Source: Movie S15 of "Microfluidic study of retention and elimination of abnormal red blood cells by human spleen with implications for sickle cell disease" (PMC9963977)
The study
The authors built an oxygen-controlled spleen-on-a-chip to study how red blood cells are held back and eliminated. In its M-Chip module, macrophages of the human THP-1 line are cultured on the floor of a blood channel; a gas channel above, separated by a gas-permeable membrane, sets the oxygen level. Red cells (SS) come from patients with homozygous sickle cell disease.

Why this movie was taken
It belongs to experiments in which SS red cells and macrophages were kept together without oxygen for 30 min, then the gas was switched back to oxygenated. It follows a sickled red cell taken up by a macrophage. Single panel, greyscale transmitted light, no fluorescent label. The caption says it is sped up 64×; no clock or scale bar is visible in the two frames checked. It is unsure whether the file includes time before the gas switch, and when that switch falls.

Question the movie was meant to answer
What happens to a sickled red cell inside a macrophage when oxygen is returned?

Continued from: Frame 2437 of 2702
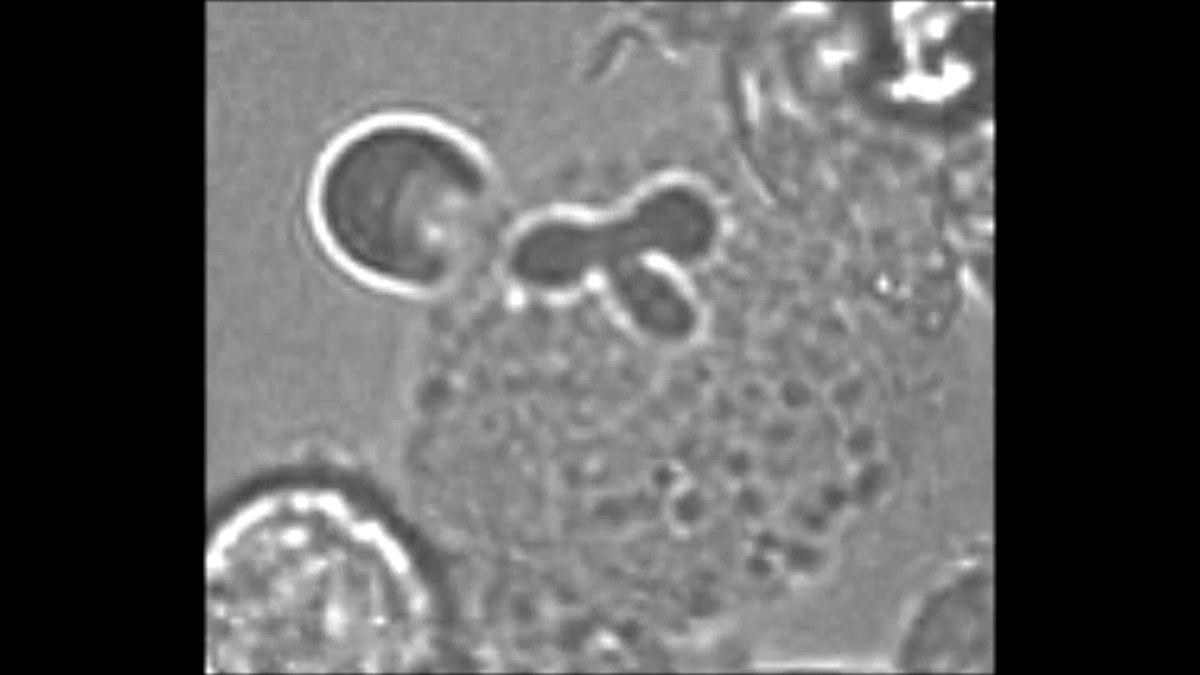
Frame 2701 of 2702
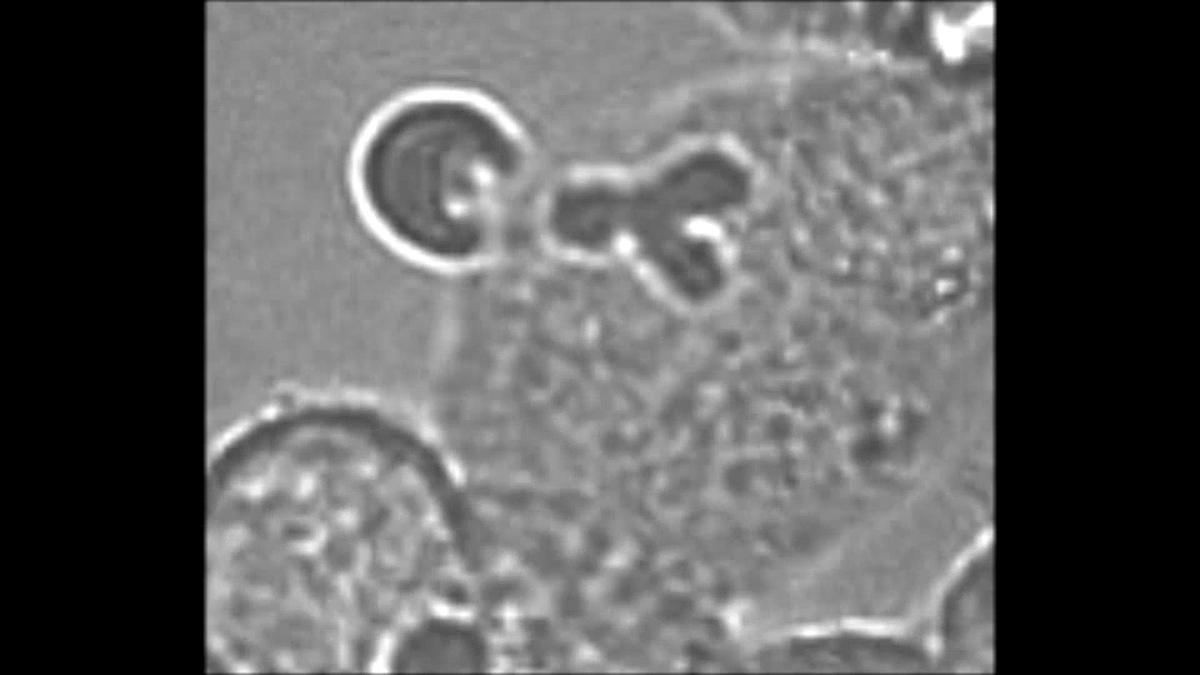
The captured red cell ends the movie without regaining its rod shape but still held by the spread macrophage, as one continuous three-armed body. Early in the interval the boundary at the base of the middle lobe gives way to unbroken dark haemoglobin, further supporting open necks. The lobe nearest the thick macrophage body grows angular corners, then rounds off again. Local cytoskeletal pulling on a softened membrane could do this, and the reversal argues against renewed polymer. Mottling in the arms appears only at the end, as the macrophage's vesicles also blur, so focus may explain it. The body keeps the area and darkness it had when it first became three-armed, so digestion and lysis remain undetected, and a sealed phagosome unproven.

The attached neighbour stays rounded outside and open toward the contact, with its internal fold still present.

The thick body's curved edge gives way to broad granular cytoplasm near the lobes, with a smooth thin margin, probably macrophage spreading or overlap.

Returning oxygen thus appears to release the captured cell from its rod shape without freeing it from the macrophage within this movie.

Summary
Without oxygen, haemoglobin S polymerises and stiffens red cells; oxygen favours fibre disassembly. Frame numbers serve as times because no clock is shown.

The spread macrophage's border already lay along the red cell at frame 1, and by frame 343 engulfment had probably begun. The captured cell lengthened from an oval into a rod (about 280–541) and held it until frame 1251, while a neighbour kept its spikes. Both then began to unsickle almost together: the neighbour withdrew its points within about 25 frames, and the captured cell shortened by some 40% to a compact oval over about 100. The neighbour smoothed further by frame 1627.

The captured cell constricted into two lobes (1526–1687), then three (1963–2149). The lobes appeared to exchange contents (2149–2437) and ended as one continuous three-armed body (2701). Macrophage actomyosin probably squeezed a softened, fluid-filled cell. The neighbour stayed attached, open toward the contact, and neither cell visibly resickled.

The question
The movie answers partly. A captured sickled cell can unsickle while the macrophage holds it (1251–1356), and is then reshaped into lobes without being released (1526–2701). Its recovery starts with the neighbour's, which supports a shared cause, most likely returning oxygen; capture did not greatly delay the onset, though it may have slowed completion. The switch is not recorded here, but in companion Movie S14, where it is labelled, free spiky cells hold their shape until the label changes and lose their spikes within a similar 25 frames.

The lobing is weaker evidence for oxygen's effect: in companion Movie S11 an ingested sickled cell rounds into two dark bodies under hypoxia.

The movie does not establish complete internalisation, because transmitted light cannot show a sealed phagosome. Nor does it show the cell's final fate: its area and darkness hold steady from about frame 2291 to the end, so lysis and digestion are not evident.

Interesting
1. The captured cell's lobes appear to trade volume (2149–2437), one roughly doubling in about 50 frames as another shrinks. Unsickling may make a red cell easier for a macrophage to knead and perhaps break up. I am moderately confident of flow, less so of its driver or its need for oxygen. Imaging labelled red cell membrane and macrophage actin in 3D, with and without oxygen and myosin inhibition, would test this.

2. The neighbour's haemoglobin forms a crescent open toward the captured cell (1687–2701). The membrane may be cupped by adhesion, or the neighbour may be awaiting uptake. Attachment is likely; its cause is uncertain. 3D membrane imaging and blocking adhesion or phagocytic receptors could separate these.

3. The neighbour draws in its points quickly, but its scallops persist to frame 1561 and smooth by 1627. Free cells in Movie S14 also keep scalloped edges for a while after losing their spikes, so a lag may be usual, from residual polymer or slow membrane relaxation. I am fairly confident of the delay, though focus affects the rim. Polymer-sensitive polarisation imaging with recorded oxygen, across many free and captured cells, would test it.

